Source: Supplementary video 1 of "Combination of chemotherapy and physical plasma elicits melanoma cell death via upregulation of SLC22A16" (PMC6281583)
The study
The authors treat melanoma cell lines with chemotherapy drugs (doxorubicin, epirubicin or oxaliplatin), with oxidants from a cold physical argon plasma jet, or with both, and study the tumour cells' response and how monocytes behave alongside them.

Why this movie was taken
It belongs to the co-culture experiments. Human SK-MEL-28 melanoma cells were given drug (0.1 µM, 24 h), plasma (30 s), both, or control treatment; 6 h later human THP-1 monocytes were added and filmed live. Red: THP-1 cells, pre-loaded with CellTrace Far Red. Green: Sytox Green, which marks dead cells. Melanoma cells carry no CellTrace label and were identified by phase contrast, which is not apparent in the two frames seen. Single panel. Which treatment this video shows is not stated. The methods give one image every 30 min for 72 h; the file has only 42 frames, so its real interval and span are unsure. No clock or scale bar is visible.

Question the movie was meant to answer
How do the monocytes move, and does the amount and location of cell death change over time in the co-culture?

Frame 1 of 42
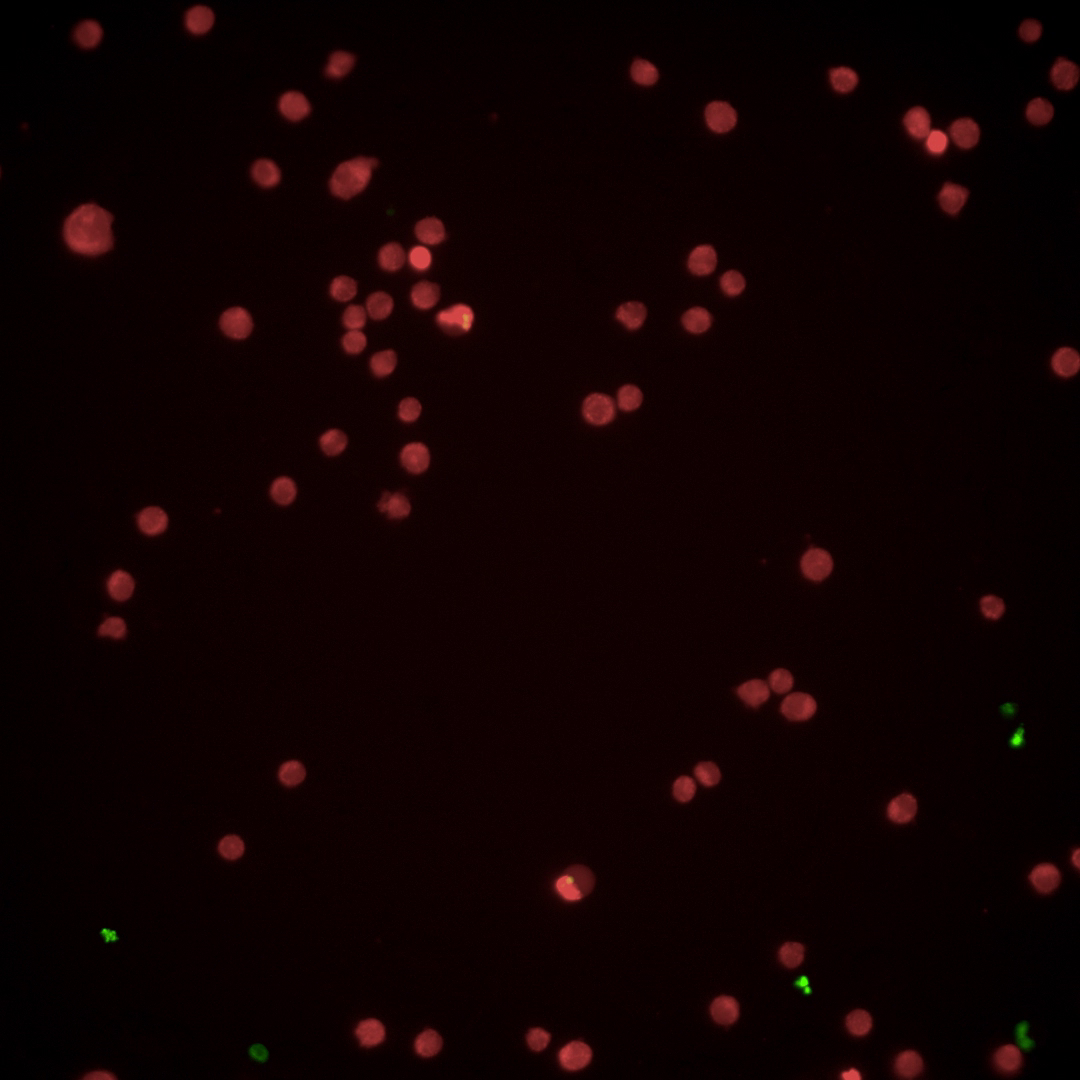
This is a two-cell co-culture: adherent SK-MEL-28 melanoma cells, already exposed to drug, plasma, both or neither, with THP-1 monocytes added on top. Monocytes normally sense signals from stressed or dying cells, crawl toward them, touch them and can engulf debris. The experiment asks whether they do so here, and whether death builds up where they gather. CellTrace binds covalently to proteins inside the THP-1 cells, so it follows each monocyte and is diluted when the cell divides. Sytox Green lights up nucleic acid only once the plasma membrane has failed. The melanoma cells carry no label, so the dark gaps may well hold living tumour cells.

At the start, about sixty monocytes are scattered singly or in loose groups. Most are smooth and round, as expected of undifferentiated suspension cells that have not spread; a few are drawn out or have ruffled edges, perhaps beginning to move. Two are oversized, the larger nearly twice the ordinary width. Death is sparse: about six Sytox-positive bodies lack CellTrace, several of them lobed or fragmented and all a little narrower than a monocyte. They could be remnants of melanoma cells or of monocytes that have lost their label. Two monocytes contain small Sytox-positive spots within compact, bright CellTrace, so they are either dying or holding engulfed debris. A few small, very bright, Sytox-negative monocytes are probably shrunken and condensed, with membranes still intact.

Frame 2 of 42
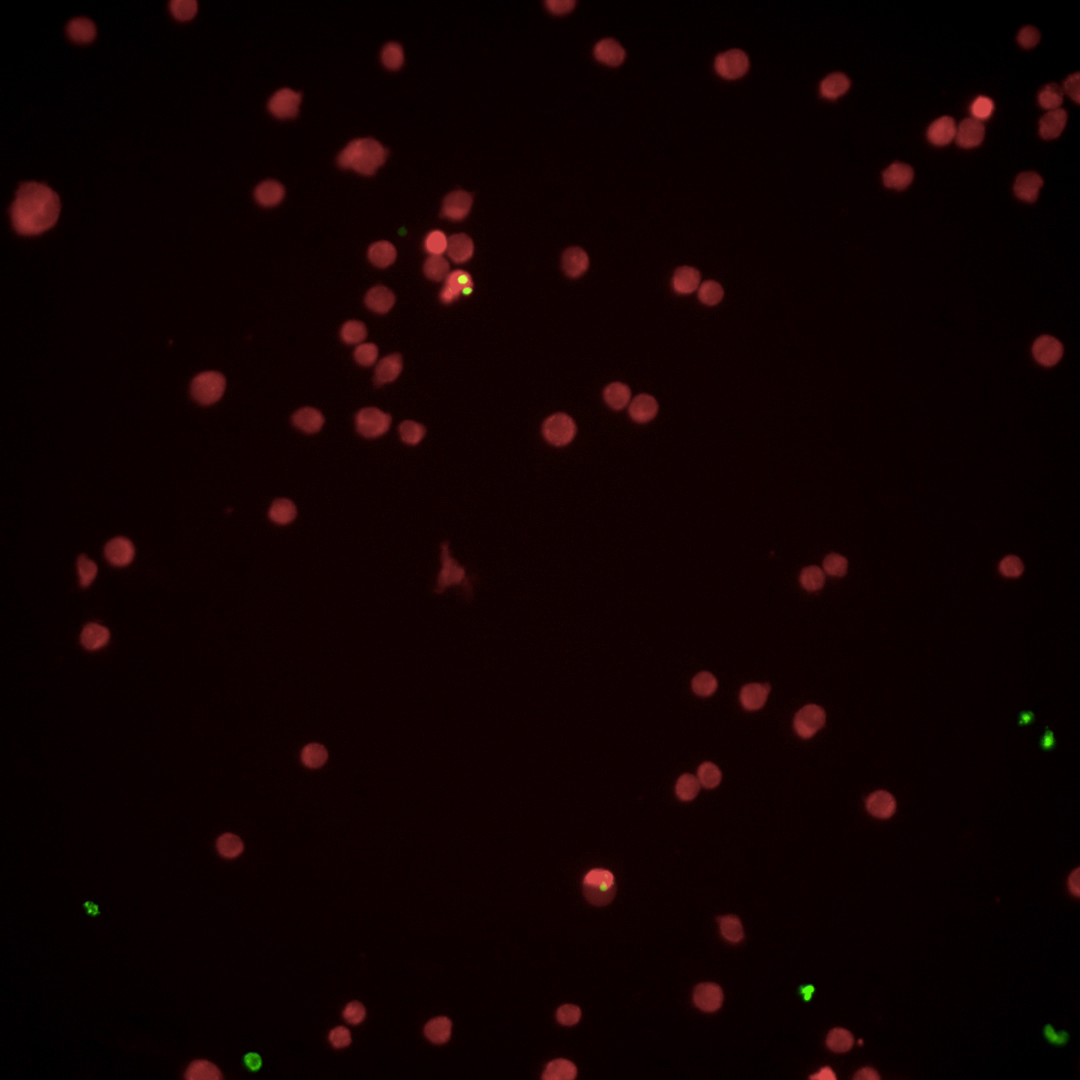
The monocytes are moving but not yet gathering. Most stay round and shift by one to a few cell widths in different directions, loosening some groups and tightening others. Sytox-positive remnants also shift by up to about a cell width, so part of this motion may be passive drift. One cell shows clearer activity: a monocyte, probably the ruffled one below the main group, is now spread with pointed extensions, which suggests adhesion and actin-driven protrusion.

Death outside the monocytes barely changes, with the same six or so remnants and no monocytes collecting around them. In the main group, the bright, compact monocyte's faint Sytox spots have become two intense bodies. This favours its own death, with dye reaching fragmented chromatin as the membrane fails, though engulfed debris remains possible. Neighbours now touch it, perhaps by chance. The other Sytox-marked monocyte still pairs a bright cap with a dim, rounded part, possibly one monocyte holding a condensed one.

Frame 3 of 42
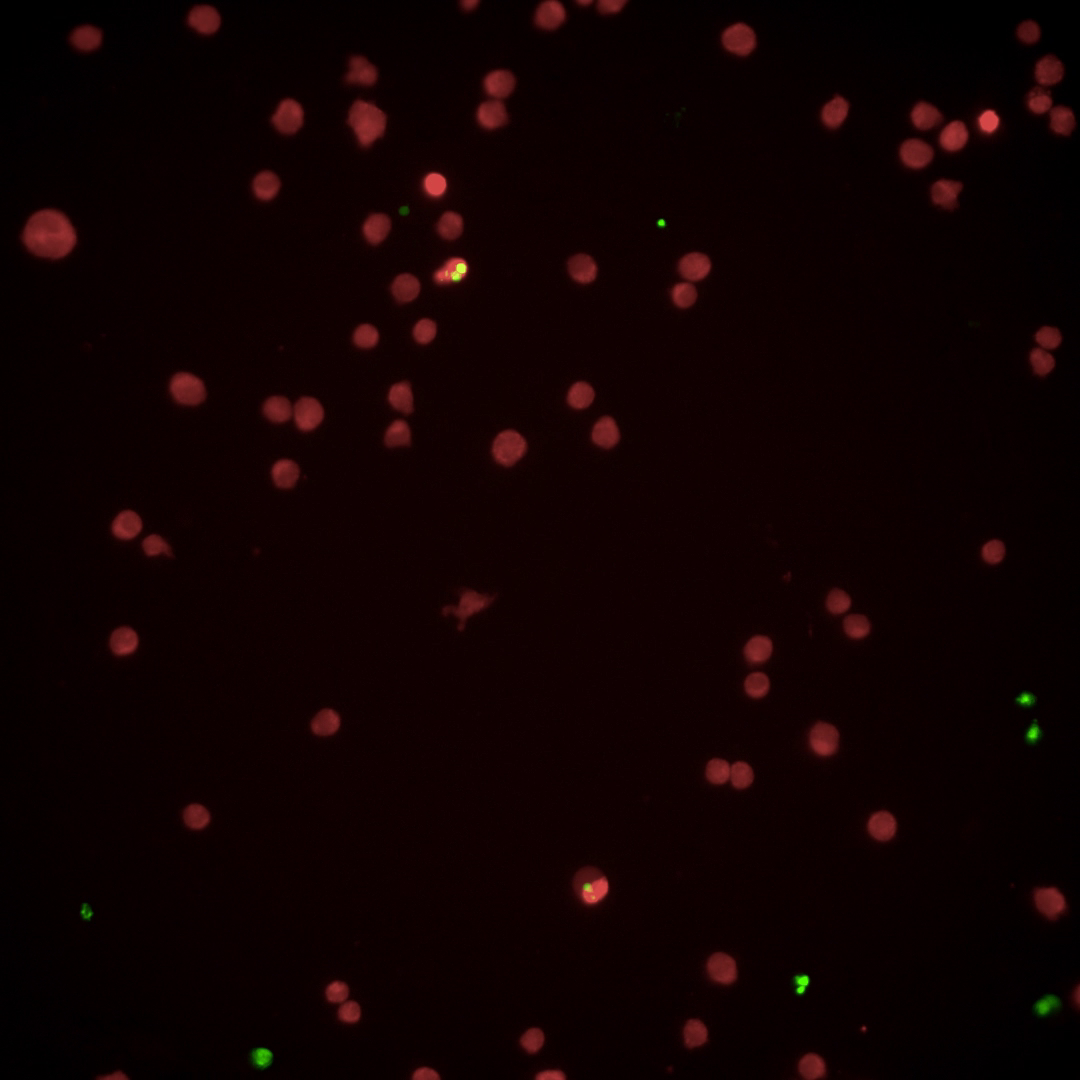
The monocytes keep moving individually, without homing toward the dead material. Many shift by one to several cell widths, while most Sytox-positive remnants move less, so drift alone is unlikely to explain it. The spread monocyte has rearranged its pointed extensions into a new ragged outline, consistent with continuing actin remodelling. A smaller cell at the left now looks teardrop-shaped with a trailing point, suggesting polarised crawling.

The dying monocyte in the upper group keeps its two intense Sytox bodies and shows smaller spots beside them, as expected if its chromatin is fragmenting. Its former neighbours have separated from it, so their contact was probably incidental. In the other Sytox-marked monocyte, the bright part has swung to the opposite side but stays within the same round outline. This strengthens the case for engulfed condensed material, though a single dying cell remains possible.

One small, intense Sytox-positive body without CellTrace has appeared, either a newly permeable fragment or debris that drifted in. Overall, death remains sparse.

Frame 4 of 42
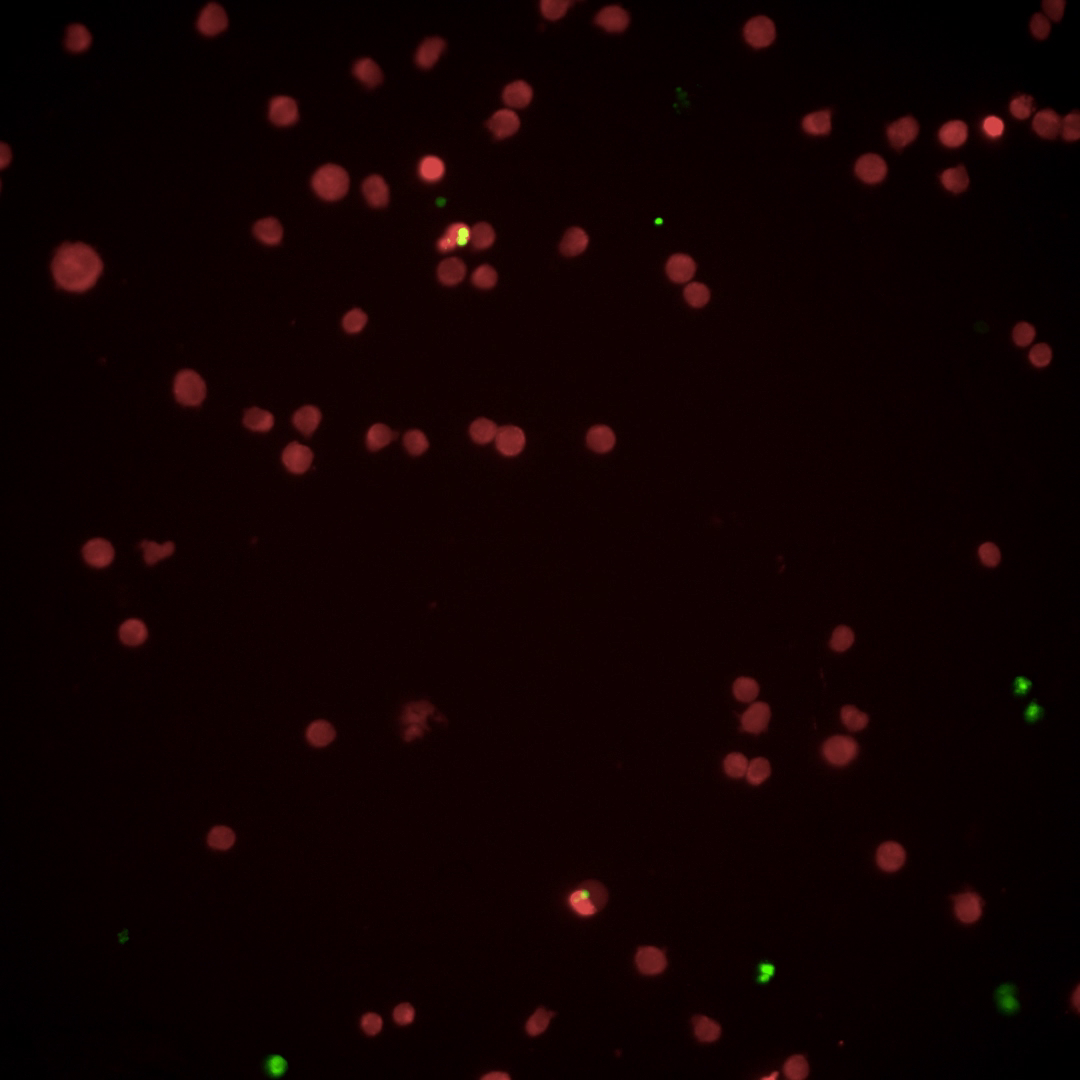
The spread monocyte now seems to be migrating as well as changing shape. If the ragged cell in the centre is the same one, it has travelled about four cell widths and exchanged its pointed arms for lobed, ruffled edges, consistent with adhesion and actin-driven crawling. The former teardrop cell at the left has become bent and lobed with little displacement, so its protrusive activity is not yet producing travel.

Three monocytes now lie close to the dying one in the upper group, one of them touching it. This could be early recruitment, but earlier contacts there broke up. In the other Sytox-marked monocyte, the bright part has swung round again within the round outline, still compatible with engulfed material.

Death remains sparse. A faint speckled remnant near the top is clearer, through greater dye binding or a focus change. Several remnants moved over a cell width in different directions, so uniform drift is unlikely; unlabelled melanoma cells may be pushing or carrying them.

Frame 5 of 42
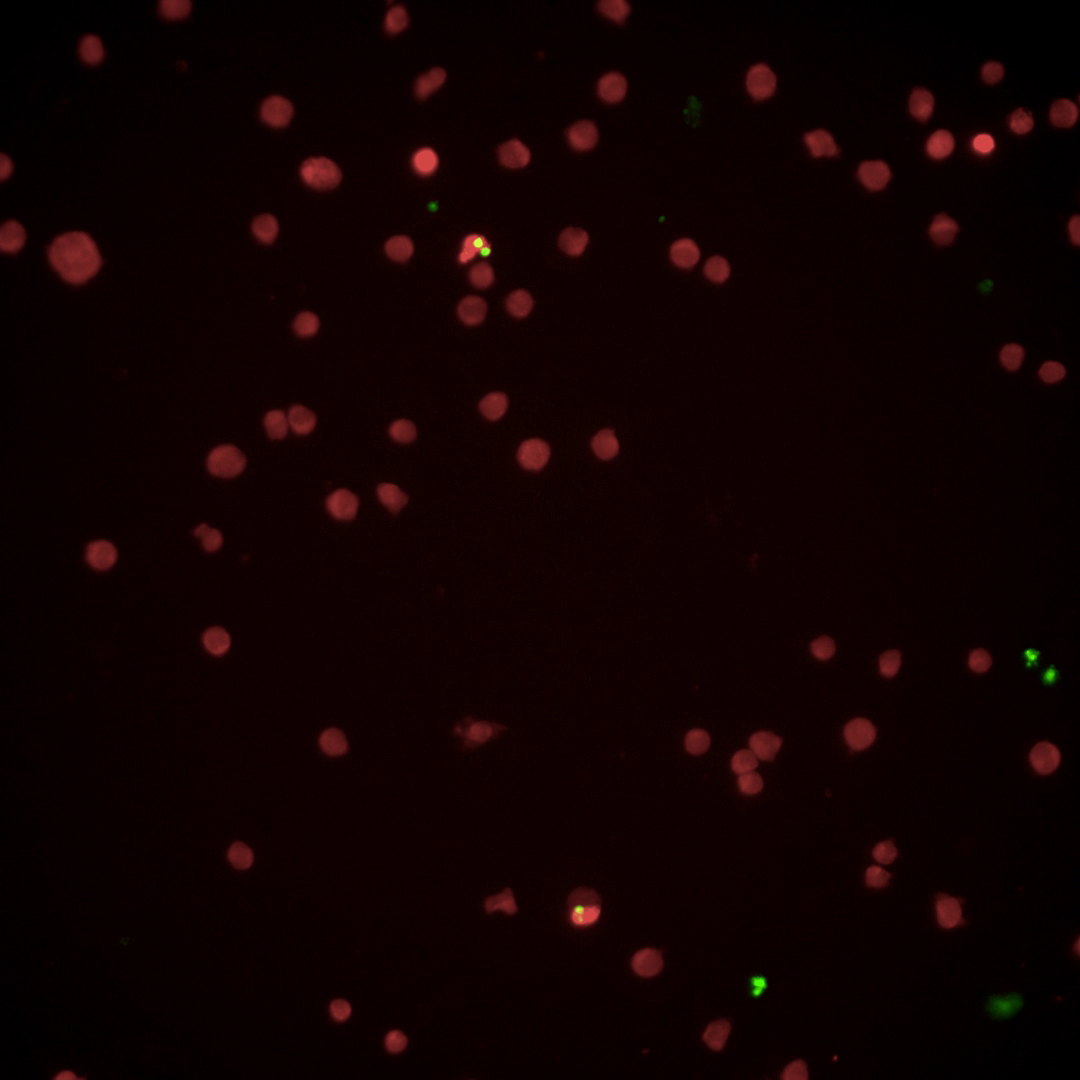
The monocytes keep migrating individually, and the actively crawling ones are becoming more polarised. The ragged central cell, if it is the same one, has travelled about two cell widths and now has a rounded body with thin, tapered extensions on opposite sides, as in an adherent, macrophage-like cell. The lobed cell at the left has probably rounded up, keeping one small lobe, and moved nearly two cell widths, so its protrusions may now be producing travel. Another lobed monocyte has come near the lower Sytox-marked one without touching it; one approach does not show attraction.

The dying monocyte's two Sytox bodies have separated, consistent with continuing nuclear fragmentation. One neighbour still touches it while the others sit farther off, so recruitment remains unproven.

Death has not increased. One remnant near the lower edge is gone, perhaps carried out of view, and a faint one at the right is clearer. The small intense body has dimmed sharply, favouring debris that is degrading or leaving focus over a newly dead cell.

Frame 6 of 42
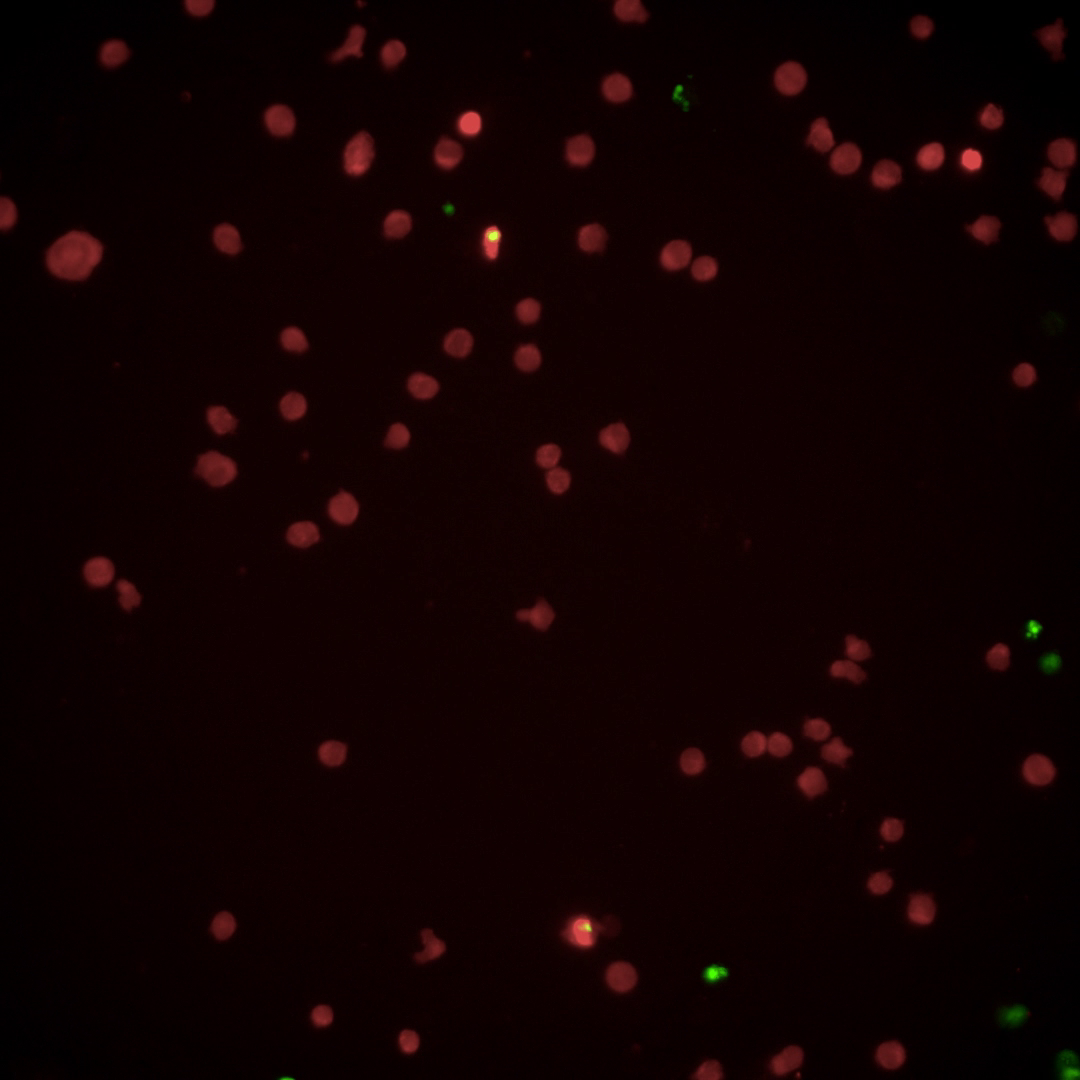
More monocytes are becoming motile, and a few may be dividing. Angular, lobed or drawn-out shapes are now commoner, especially at the upper right, which suggests actin-driven protrusion. The central crawler, if it is the same cell, has travelled four to five cell widths and has a broad body with one blunt projection. Below the upper group, a large round monocyte has apparently given way to two smaller, touching ones of roughly the same combined volume. Division is likely, though a chance meeting cannot be excluded.

The dying monocyte has contracted into a compact, elongated body with one visible Sytox mass, and its neighbours have all left, which argues against recruitment. The lower Sytox-marked monocyte has lost its round outline: its bright part is now ragged, with a faint round body beside it. This weakens the engulfment reading and would fit a single dying cell with a collapsed or shed bleb.

Two Sytox-positive bodies appear at the field's margins and may have been carried in, so death has not clearly risen.

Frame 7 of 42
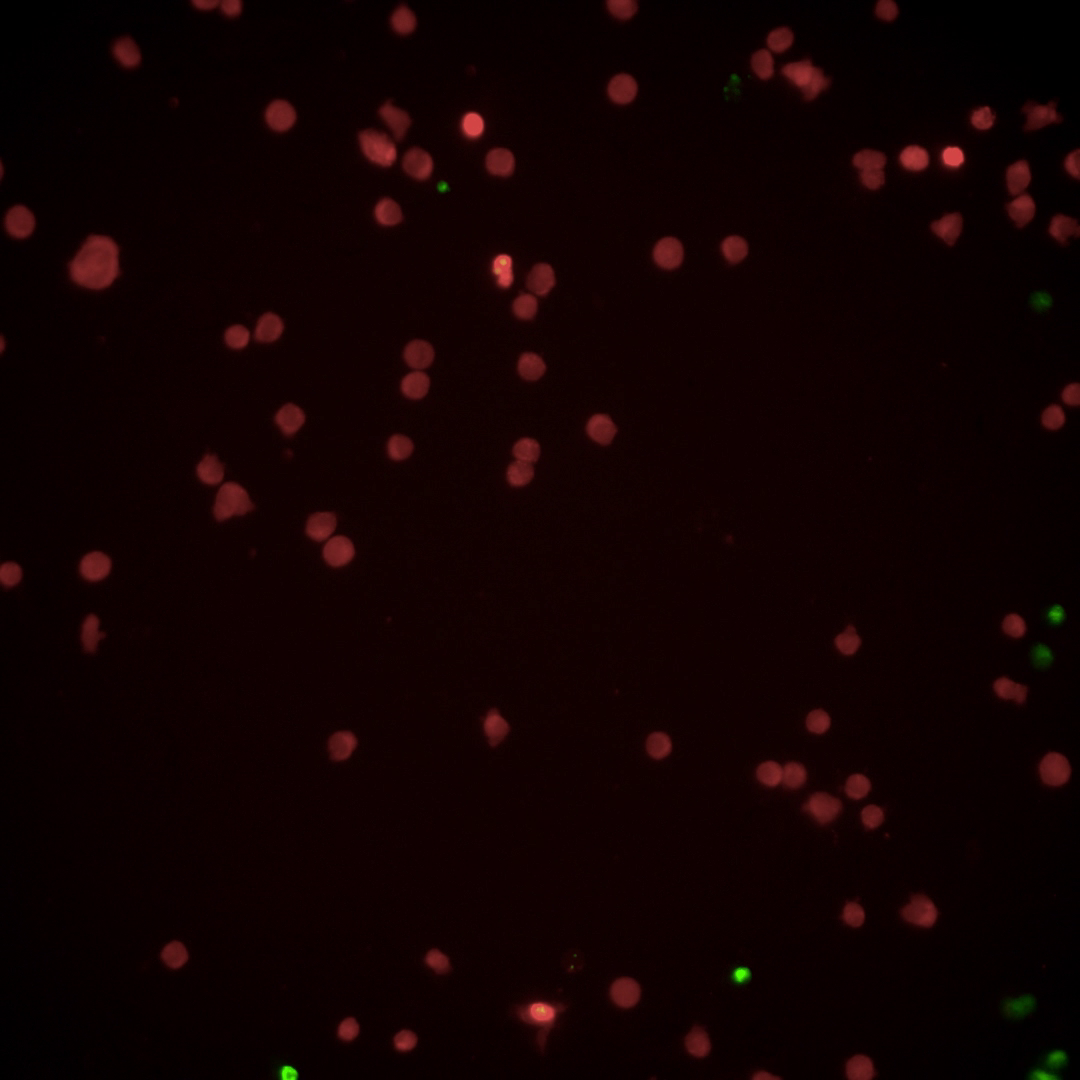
The lower Sytox-marked monocyte now looks more like a living phagocyte than a corpse. Its bright, condensed core sits inside a dimmer cell with thin, tapered extensions, and the whole has moved about three cell widths, leaving what may be a faint, speckled remnant behind. Dead cells do not spread, so my move away from engulfment last frame was probably premature, although a neighbour could have just picked up the corpse.

The dying monocyte in the upper group has become lobed, and its Sytox signal has weakened to two small spots, consistent with DNA breakdown or a focus change. Two monocytes lie close by, but earlier visitors left.

The central crawler, if the same cell, has covered about four cell widths and is now spindle-shaped. The suspected daughter cells moved together, modestly supporting division. At the upper right, several monocytes lie near a fading remnant without clear engulfment. Death shows no clear rise; the marginal bodies are mainly more fully in view.

